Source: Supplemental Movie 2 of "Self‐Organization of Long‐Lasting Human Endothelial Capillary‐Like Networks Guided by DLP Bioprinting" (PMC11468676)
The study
The authors mix human endothelial progenitor cells from umbilical cord blood into light-curable hydrogels and use digital light processing bioprinting (patterned UV light projected through a 10x objective) to print cell-laden shapes on a glass coverslip: lines, branching trees or capillary-bed designs. Unpolymerized gel and cells are washed away, and the constructs are cultured in endothelial medium. They compare hydrogel mixes based on methacrylated gelatin, methacrylated collagen or both, with methacrylated hyaluronic acid and fibrinogen.

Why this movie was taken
It is a time-lapse of cells in a printed construct early in culture. It looks like phase contrast, with no fluorescent marker; one field, 10x objective, 37 °C and 5% CO2. The printed clock runs from 0 h to 59 h over 60 frames, so about 1 h per frame (the methods give images every 30 min). The exact hydrogel mix, printed pattern and delay between printing and 0 h are not stated for this movie. No scale bar is visible.

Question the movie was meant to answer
How do the cells in and around the printed hydrogel behave over this period, and does their arrangement change?

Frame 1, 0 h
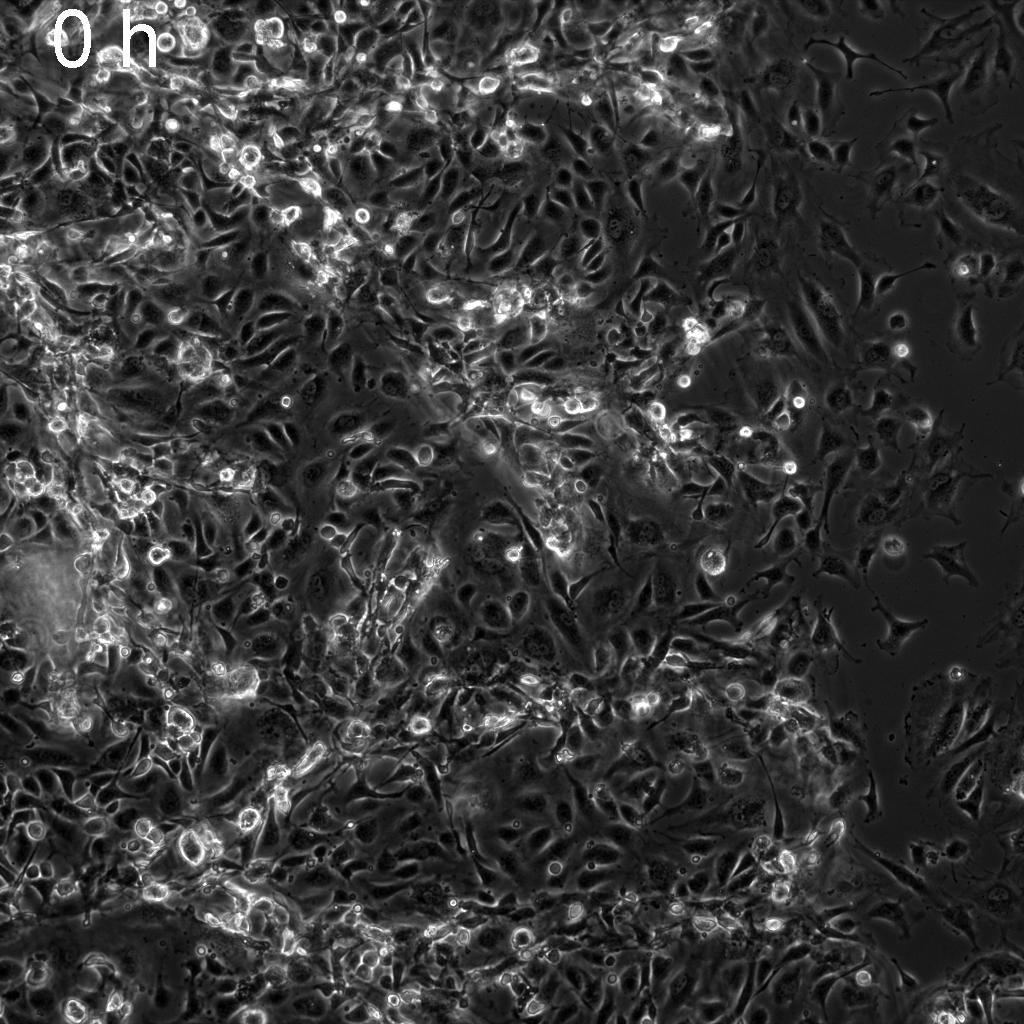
Endothelial progenitor cells from cord blood are living here in two settings, the printed hydrogel and the glass around it. Such cells normally adhere through integrins, divide, migrate and join through VE-cadherin junctions, forming either a flat cobblestone sheet or, in a soft matrix they can pull on and digest, cords that may become tubes. Gelatin and collagen supply adhesion sites and protease-cleavable sequences, and fibrinogen, if present in this mix, supplies further adhesion sites. The movie asks whether the cells keep the printed arrangement or rebuild it.

The culture is already well established, so 0 h is probably a day or more after printing. Rounded, refractile cells crowd along branching tracts that probably mark the printed gel; some may be embedded, dividing or dying, which a single frame cannot separate. Between the tracts, flat polygonal to spindle-shaped cells nearly cover the spaces, so many have probably crawled out of the gel, although leftover cells from washing could also have seeded the glass. Beyond the construct's edge, sparse cells extend long protrusions over open substrate, a shape typical of migrating cells with few neighbours. A few very large, flat, granular cells look senescent. No lumens can be identified.

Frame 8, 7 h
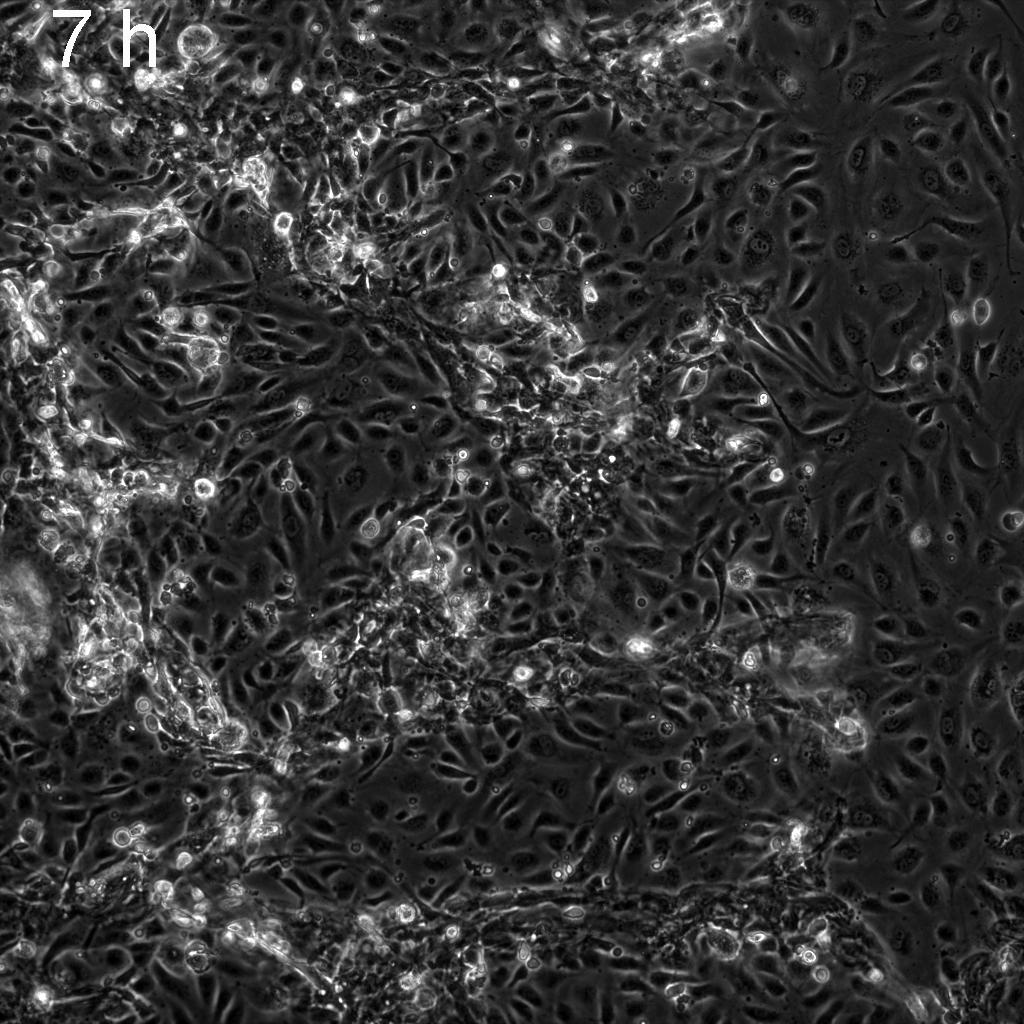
The endothelial cells have spread over the open glass beyond the construct and are reshaping the tracts behind them. The gap fills outward: the bare ground nearest the construct is mostly covered by about 3 to 4 h, the farthest strip only by about 7 h. Cell number there rises by roughly half in that time, too fast for division alone, so migration from the crowded construct probably did most of it, helped by spreading of cells already there. As neighbours meet, the sparse, long-armed shapes give way to polygonal and spindle cells in a nearly continuous sheet, probably through new VE-cadherin contacts and contact inhibition.

The tracts are not holding their outline. A diagonal spur in the centre shrinks away, the arm joining the lower tracts near the edge fades to separate clumps, and another short strand broadens into an irregular cluster. Elongated cells briefly converge on one point between the tracts, and others fan from a tract's edge, which suggests actomyosin pulling. Traction on gel weakened by proteases could explain this, though partial detachment from the glass is also possible. No lumens are identifiable.

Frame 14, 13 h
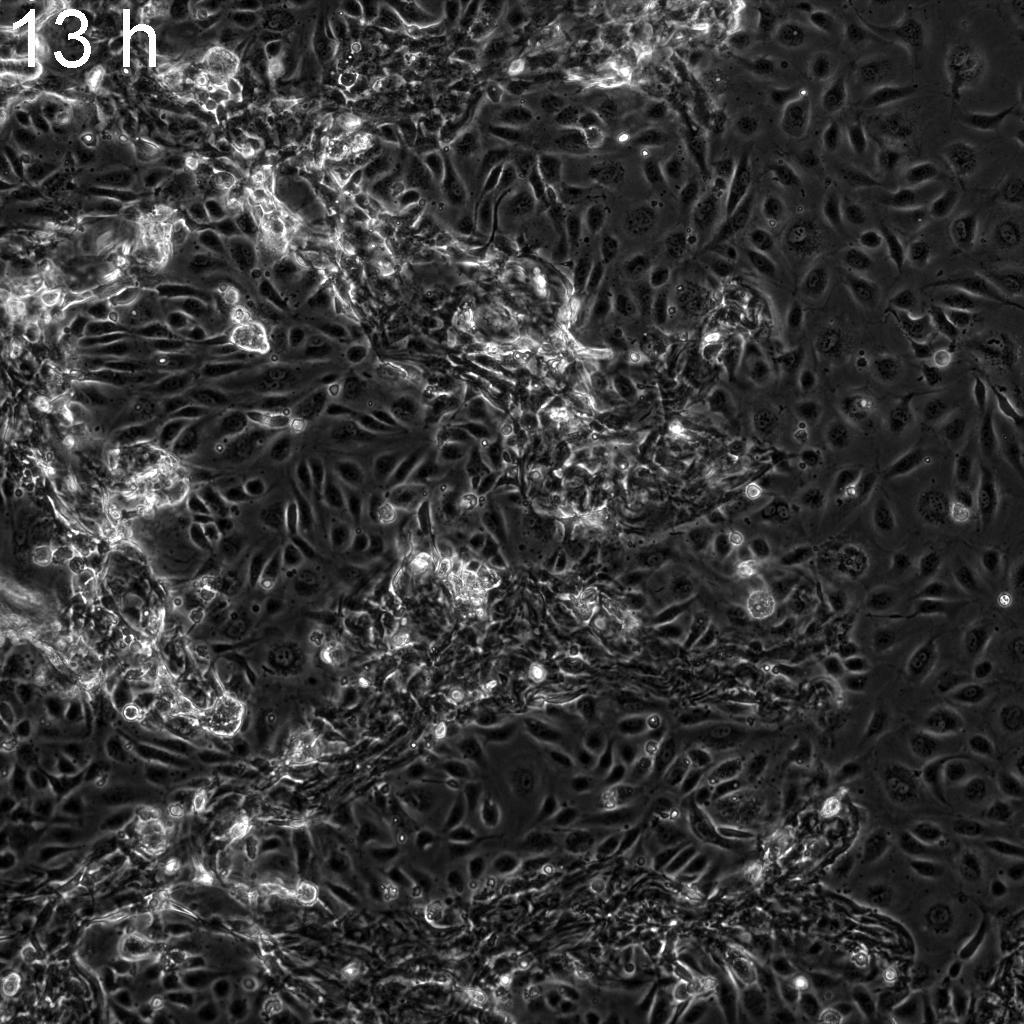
The endothelial cells are now pulling the tracts into denser masses while the sheet between them stays nearly continuous, so the printed outline is eroding by contraction rather than by cell loss. A short side branch of the tract farthest from the open edge draws back into a rounded cluster over about four hours, and a small nearby clump tightens into a compact ball. The two clumps left from the arm at the construct's edge reach toward each other from about 8 h, are joined by a thin curved strand only around 11 h, and part again by 12 to 13 h, as if the link thinned under tension.

Between the tracts, spindle cells line up in parallel, and some converge on a point around 10 h before dispersing. That fits actomyosin pulling passed between neighbours through junctions and shared gel, although crowding and contact guidance could also align them. A rounded pair at 11 h suggests division, so proliferation probably adds to crowding. Some tract outlines enclose flat spaces, but nothing shows them to be lumens.

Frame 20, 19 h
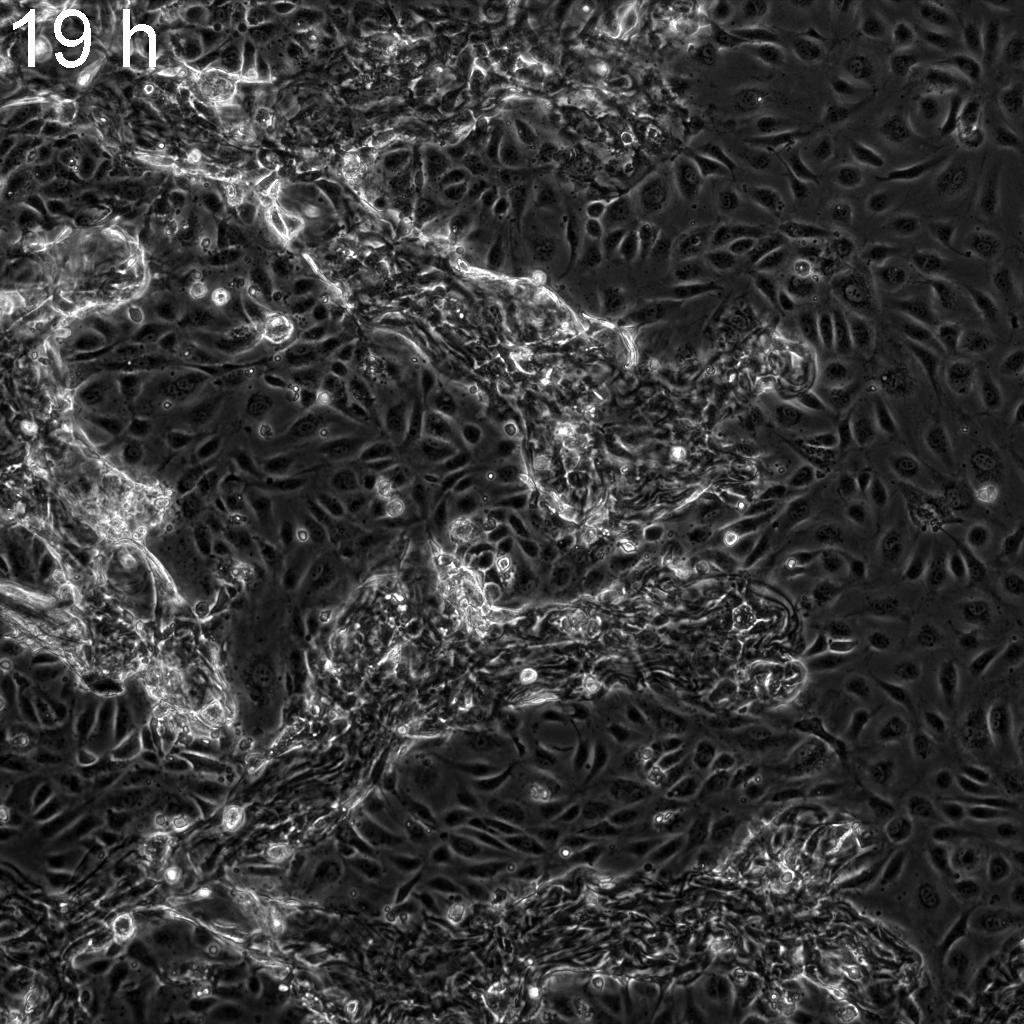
The endothelial cells are turning ragged, clumped tracts into cohesive cords with smooth, taut-looking edges. Many rounded cells give way to elongated cells packed along the tract axis, clearest in the lower tracts, probably as they spread and form junctions. In the tract farthest from the open edge, the stump of the retracted side branch is drawn into a point flanked by concave edges, while a second side branch nearer the top of that tract shortens and rounds into a smooth lobe by about 16 h. A continuous rim develops along the central diagonal tract from about 16 to 19 h. Concave arcs between anchored points fit actomyosin tension carried along the cell border, though fibrous gel could bear some of it; a focus shift might sharpen the rims but would not reshape the outlines.

Contraction is not uniform, which qualifies my emphasis on densification: the middle tract broadens into a blunt outer end as nearby clumps merge with it. The flat sheet persists between cords, suggesting cells are sorting into two stable arrangements. No lumens are identifiable.

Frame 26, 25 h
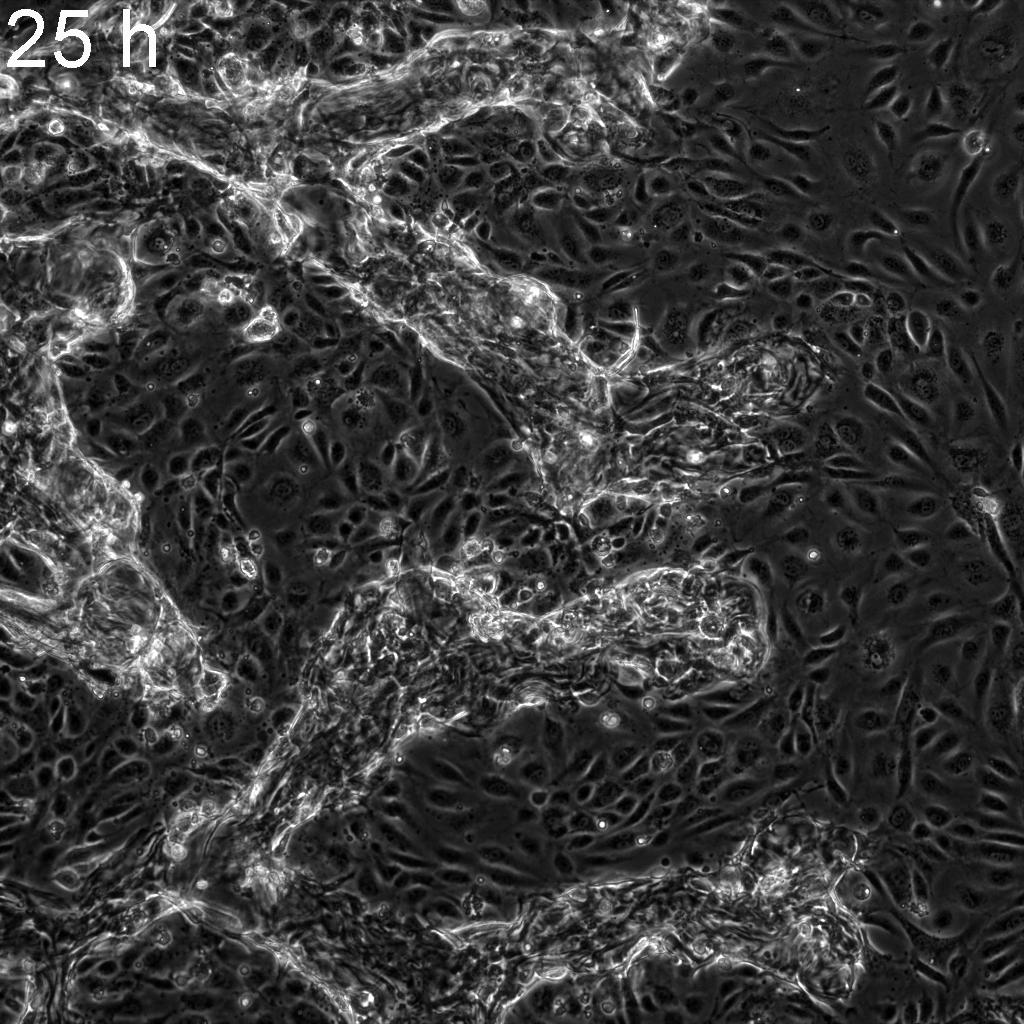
The endothelial cells are compacting most tracts into narrower, rim-bounded cords, and tension along the borders seems to be spreading. The middle tract, which I singled out for broadening, now reverses: its blunt end draws back and gains a smooth, nearly continuous rim by about 23 h. In the tract farthest from the open edge the pointed stump flattens into the border, the outer end of the lowest tract recedes, and the uppermost tract gains clear borders by 24 to 25 h. Stronger edge halos suggest the cords are also thickening, as gel and cells pulled inward would pile upward.

A curved strand lying along the outer flank of the central diagonal cord comes free at one end between 19 and 20 h and swings outward over the next few hours, while its other end stays fixed where the cord meets the outer fan. It is probably a stiff fibre or cell remnant that straightened once its anchor gave way. The outer fan stays loose, its cells aligned toward the cord as if under traction. Flat cells occupy the vacated ground, probably by spreading or migrating. A rounded cluster persists for all six hours, too long for ordinary mitosis and more likely dying or loosely attached cells. No lumens are identifiable.

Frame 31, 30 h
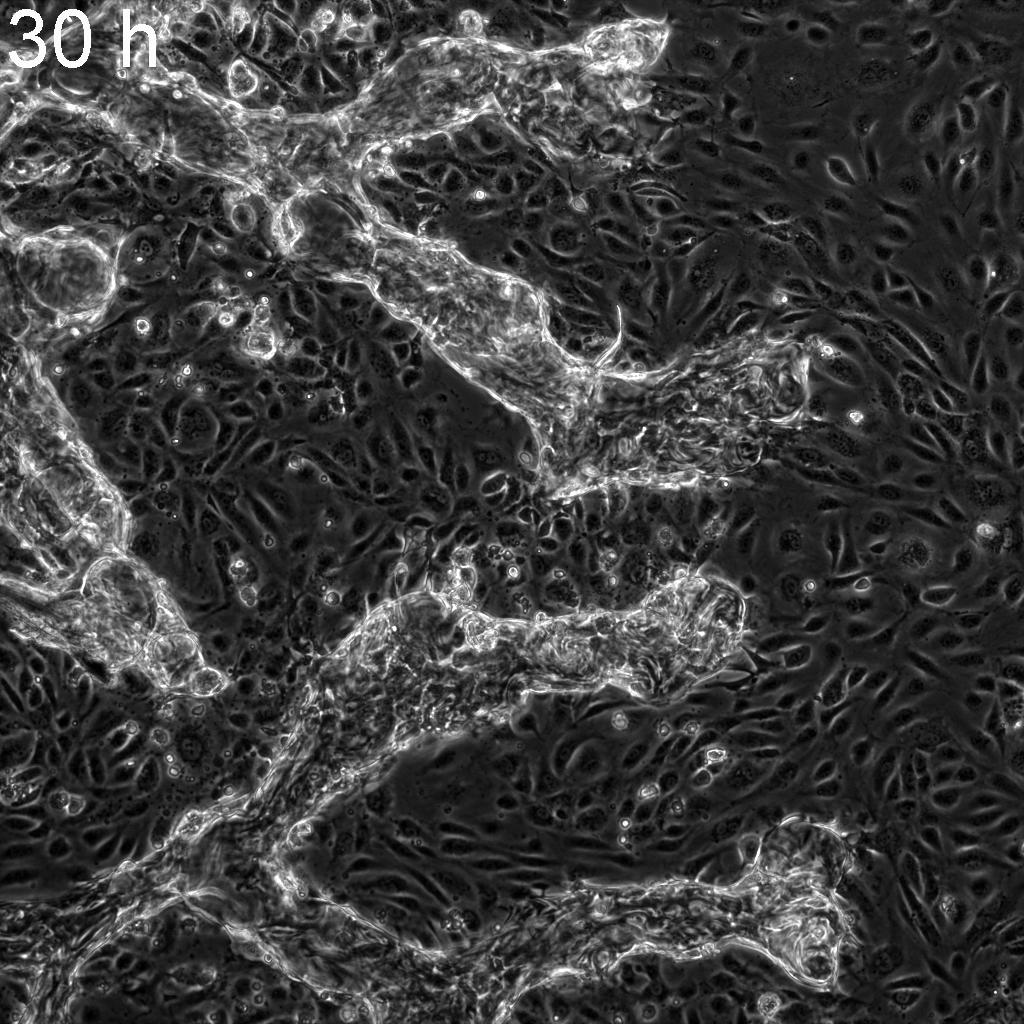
The endothelial cells are now drawing the last loose part of the construct into the cord network. The outer fan, whose cells were only aligned at 25 h, gains a taut lower rim by about 27 h, then a rounded end and a concave upper border. Cords mostly narrow more than they shorten: the diagonal and middle cords slim visibly, while the middle and lowest tips recede only slightly and the uppermost tip somewhat more. That is what actomyosin contraction would produce if junctions and most ends remain anchored, although gel degradation could also thin the cords. Club-shaped ends develop on the uppermost and lowest cords, probably where inward-pulled material collects.

The curved strand keeps its foot in the corner between cord and fan, and its free end shifts by about as much as the cord's flank, so it is being carried along rather than left behind. Smooth ground beside the diagonal cord shows no obvious cells, so refilling may lag locally, or very thin cells may cover it. The rounded cluster between cords persists, further weakening mitosis as its explanation. Rounded, rimmed compartments within cords could hold gel or fluid; no lumens are identifiable.

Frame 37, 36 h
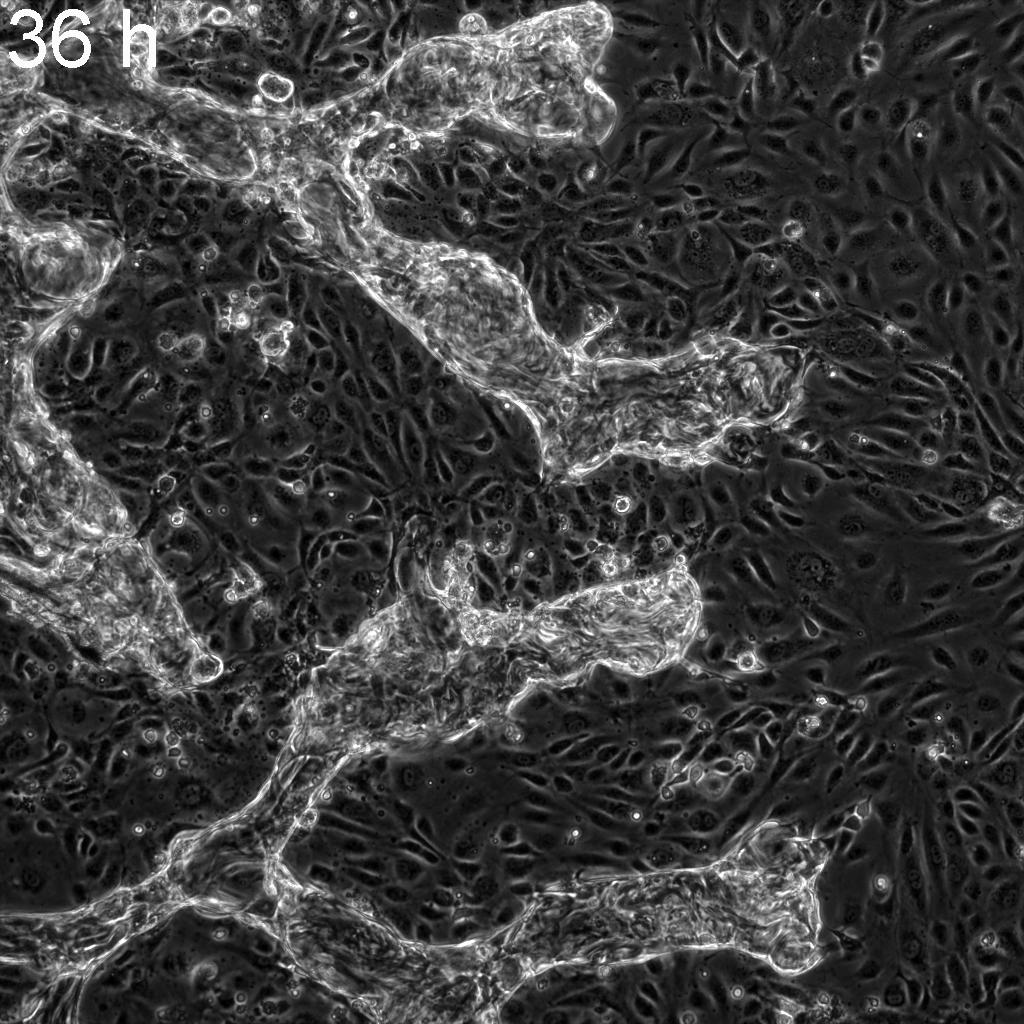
The endothelial cells are now shortening the cords as well as thinning them, so some outer ends that I took to be well anchored at 30 h are giving way. The uppermost, middle and lowest cords draw back their tips. The middle cord's ragged end becomes a smooth, rimmed lobe by about 33 h and then keeps receding, while the loose lower flank of the uppermost cord is gathered into its blunt end. Fine strands still run from some retreating corners to the sheet, probably remaining adhesions under load. The fan holds its tip almost in place but loses width as its lower border pulls up.

Thinning is uneven: the middle cord's stem narrows to a neck while its body stays broad, as if tension is moving cells and gel toward wider regions, though local gel digestion would look similar. Elongated cells, many roughly parallel to the diagonal cord, now occupy most of the smooth ground beside it, supporting delayed refilling, probably by migration. No lumens are identifiable.

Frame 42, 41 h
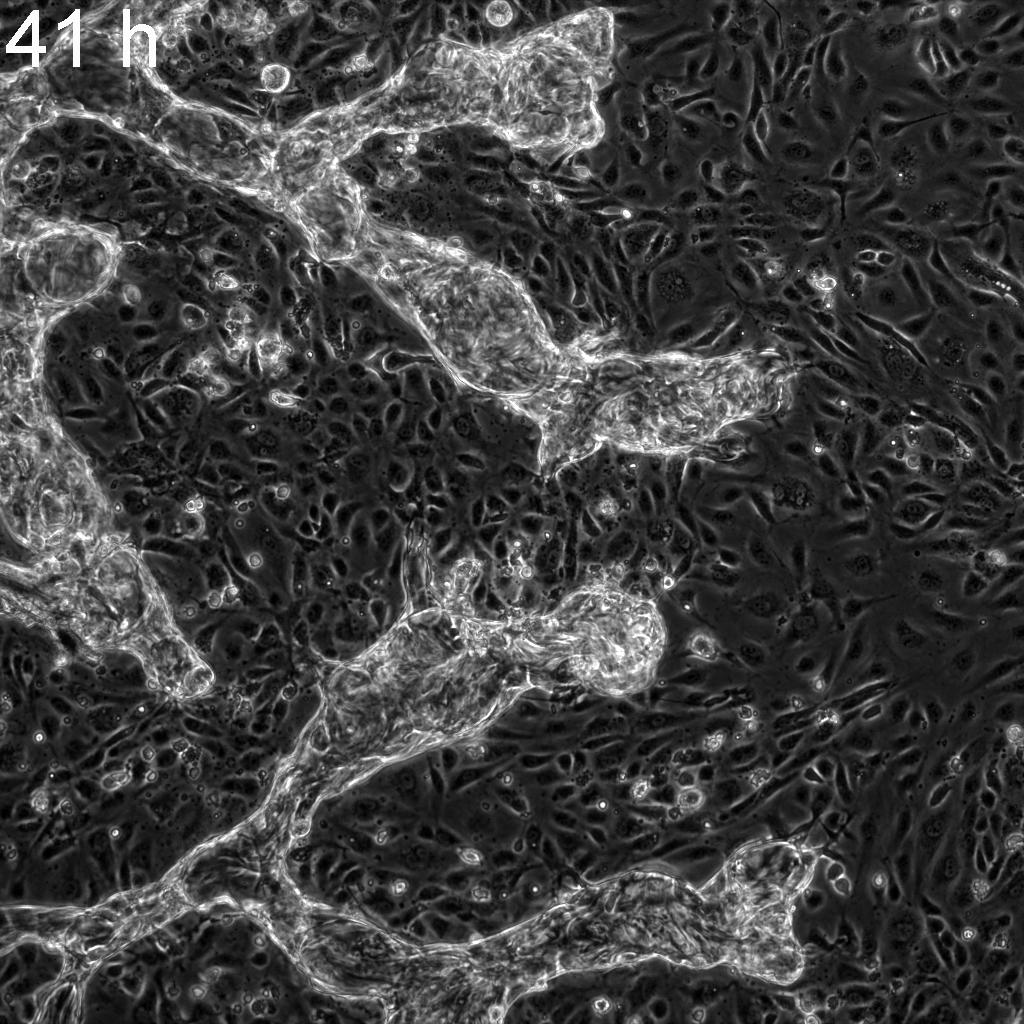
The endothelial cells are dividing the cords into swollen masses joined by narrower necks, and the middle cord shows it best. Its outer end recedes slowly until 40 h, with a lower corner drawn out as if still tethered to the sheet. By 41 h that corner is gone and the end has become a compact bulb behind a new neck. A slow pull followed by rounding within about an hour suggests that the last adhesions gave way and stored actomyosin tension rounded the mass. Local gel digestion could have weakened the neck, but is less likely to round the end by itself.

The lowest cord also gains a bulge and a waist behind its tip, whose corners stay drawn out, probably by surviving attachments. The fan thins further with its tip almost fixed, and the uppermost cord's stem slims. The flat sheet remains nearly continuous beside the retreating cords, so the sheet and cords behave as separate but connected tissues. No lumens are identifiable.

